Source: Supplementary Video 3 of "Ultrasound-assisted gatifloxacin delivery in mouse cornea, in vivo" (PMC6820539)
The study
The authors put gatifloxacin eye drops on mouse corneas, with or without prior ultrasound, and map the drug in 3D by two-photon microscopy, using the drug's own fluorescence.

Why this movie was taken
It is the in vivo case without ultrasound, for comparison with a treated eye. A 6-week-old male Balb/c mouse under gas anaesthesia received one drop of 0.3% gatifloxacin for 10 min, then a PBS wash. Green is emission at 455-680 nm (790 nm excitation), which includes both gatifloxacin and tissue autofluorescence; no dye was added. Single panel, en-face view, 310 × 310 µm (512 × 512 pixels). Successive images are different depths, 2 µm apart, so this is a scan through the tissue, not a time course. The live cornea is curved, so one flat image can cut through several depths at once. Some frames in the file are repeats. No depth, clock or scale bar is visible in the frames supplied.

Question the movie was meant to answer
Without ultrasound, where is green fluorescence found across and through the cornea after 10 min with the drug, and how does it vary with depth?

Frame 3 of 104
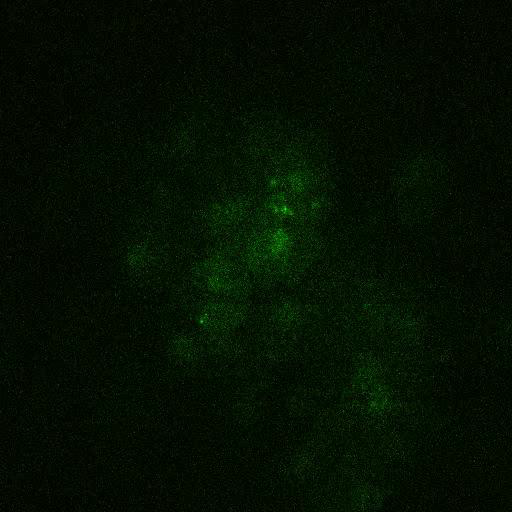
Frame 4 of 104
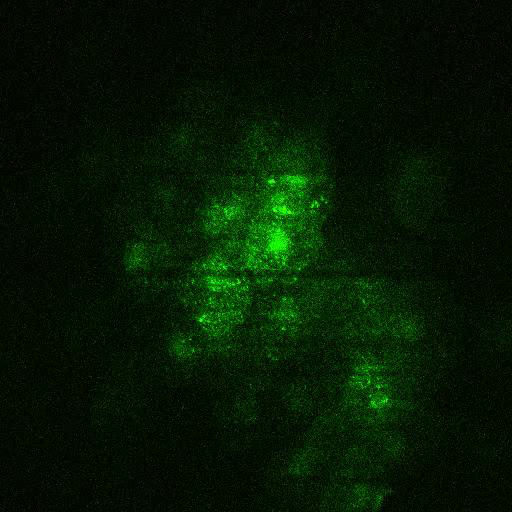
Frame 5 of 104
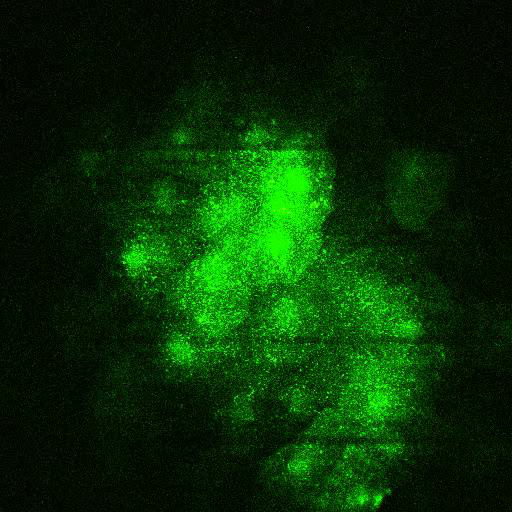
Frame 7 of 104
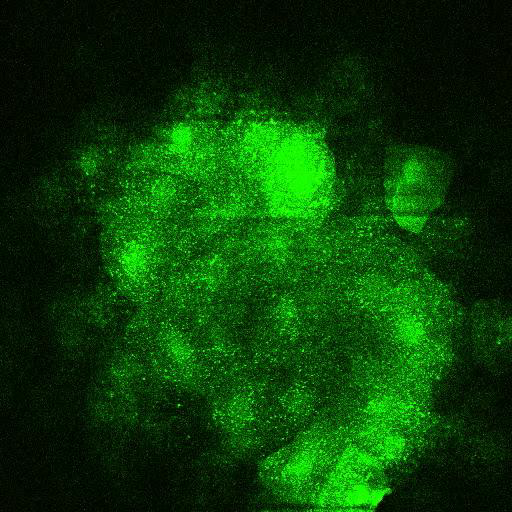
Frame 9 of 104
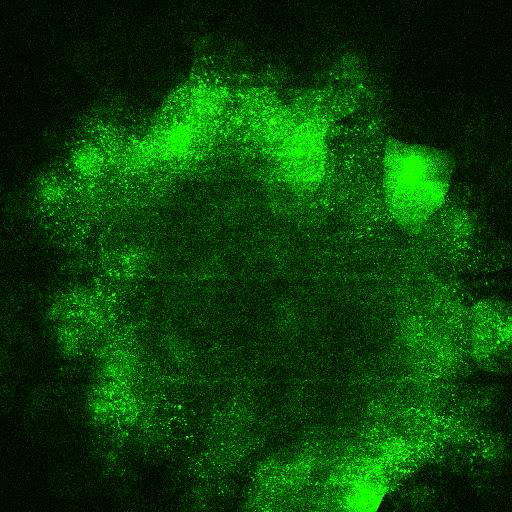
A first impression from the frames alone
Nuclear contrast seems to reverse with depth: bright compact bodies in surface cells, dark spots in wing cells. Frames 3–9 show a compact bright body that keeps its place over about five sampled planes near the apex, where the surface is almost level, so cell tilt explains little of it. Several neighbouring territories in frames 5–7 also hold one such body each. By frames 17–21 the wing layer shows dark spots about 5 µm across in faint cytoplasm. NAD(P)H and flavins normally leave nuclei dark, so bright bodies in surface cells would be hard to explain by metabolism alone and could be gatifloxacin in nuclei of ageing, leaky cells. If so, nucleus-to-cytoplasm contrast would show where drug has entered within a single scan, and the reversal would mark how deep it got. This is inference: a thicker cell centre or perinuclear organelles could look the same, and 5 µm is rather small for wing-cell nuclei.

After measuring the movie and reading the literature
Bright centres in drug-coated corneal surface cells
After an antibiotic eye drop, some places on the surface of one mouse cornea show bright spots about 10-20 µm wide, once clearly inside a single cell, and the cells below show small dark spots, but nothing here proves the bright spots are nuclei and the spots are no commoner than chance mottling.

What is missing comes first: no nuclear stain, no unclipped stack and no second clean live eye exist here, so the link between bright bodies and nuclei is untested. Two tests that could be run went against the wider claim. Bright blobs are no commoner than dark ones or than blobs in phase-randomised images, and 13 of 23 stand out on all sides against 13.5 by chance. Ex vivo, 1 of 11 does, against 3.5.

Individual bodies are nevertheless real structure. The named one is 1.5 to 2.4 times brighter than its surround in frames 3, 4, 5, 7 and 9 and stays in place; 20 of 21 blobs last at least three planes, though the bright layer is itself several micrometres thick. They remain when each pixel is given its maximum over depth, which removes dome tilt. In one cell with a sharp outline, an unclipped body of 10.5 by 13.1 µm stands above the rest of the cell, away from the apex-facing edge.

Other bodies reach 16-20 µm. Bright blobs sit about 0.6 µm higher than their surround and dark patches lower, as where a flat cell bulges over its nucleus. In the outlined cell the body brightens first and then clips completely, so height and concentration cannot be separated. Against thickness, little-clipped bodies are not axially thicker than their rings.

The dark spots below are secure: 52-58 of 60 chosen in frames 17-20 are dark again in the next plane, against 31 of 60 in stroma. They occur in all three other movies, and the source paper already says pixels over structures such as the nucleus are dim. Bright spots mix with them from frame 20 down, so no single reversal depth exists. Depths are nominal: the stack is 114 µm from surface to endothelium, but about 160 µm in Fig. 4.

In the ultrasound-treated eye, signal below the surface is higher (39-55 v 27), yet dark-spot contrast is about the same. If layers and gain match, added drug did not fill the nuclei, so this contrast would not mark drug depth. Ex vivo contrast is shallower for unknown reasons.

No-drug corneas are nearly black at the surface, so drug supplies the brightness. I favour relief and uneven drug load (about 0.6) over nuclear drug (about 0.2). The closest paper opened reports strong surface and intracellular gatifloxacin; I found no report of bright bodies, though its figures could not be viewed.

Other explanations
1. Gatifloxacin in nuclei of leaky surface cells, about 0.2. For: in 1 outlined cell the body is round, 10-13 µm, and not on the apex-facing edge. Against: the named body and others reach 16-20 µm, large for a mouse nucleus (established knowledge, not measured here); counts at chance; no repeat ex vivo.

2. Perinuclear organelles holding drug, about 0.1. For: puncta in frames 3-4. Against: unresolved from shot noise and motion lines.

3. A loosening overlapping cell or drug on the surface, about 0.1. For: patches of both signs. Against: the outlined cell.

4. Tilt or pixel noise alone: rejected.

5. Contrast as a marker of how deep the drug got: weakened. Dark-spot contrast in the next plane is -0.165 to -0.207 in the ultrasound eye (frames 13-20) and -0.159 to -0.212 here (frames 17-20), though signal there is 39-55 against 27. Added signal did not fill the dark spots. This is one eye against one eye, and it assumes matched layers and gain. Against this reading, ex vivo contrast without ultrasound is shallower (-0.078 to -0.091), so contrast does vary between corneas for reasons not identified.

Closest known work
Nearest: PMC4853790 (opened, passages), same drug, tissue and 790 nm excitation. Same: gatifloxacin strongest in the superficial epithelium, poor penetration, 'high intracellular distribution'. Different: the passages read do not describe nucleus-to-cytoplasm contrast or bright bodies; its figures were not viewable, so they may show them. Left as new: only the description of 10-20 µm bright bodies at the surface in one eye, one of them inside a cell outline.

PMC3904830 (opened, passages): fluorescein in cultured cells. A hyperfluorescent subset holds dye in cytoplasm and nucleus, cytoplasm appearing higher. Same: uneven dye load. Different: dye, culture, no nuclear excess.

PMC9783858 (opened, passages): review of two-photon cornea imaging; no such reversal in the passages read.

PMC6820527 (opened, passages): moxifloxacin in conjunctiva, bright goblet cells; different cells and tissue.

PMC6010410 and PMC6155010: seen in search only, not opened.

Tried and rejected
Counting and isolation as proof of one body per cell: at chance. Ex vivo repeat: 1 of 11 isolated, below the surrogate mean of 3.5. A low-threshold multi-scale finder gave 247 blobs, too permissive. Centroid-in-depth comparison is biased by deeper haze. A thresholded spot-persistence count was uninformative and was replaced by next-plane measurement with a stromal null. Some Gaussian fits failed or ran away in frame 7. Dome radius saturated at the image edge and was not used. Blob numbers vary slightly with offset handling (25, 23 or 21).

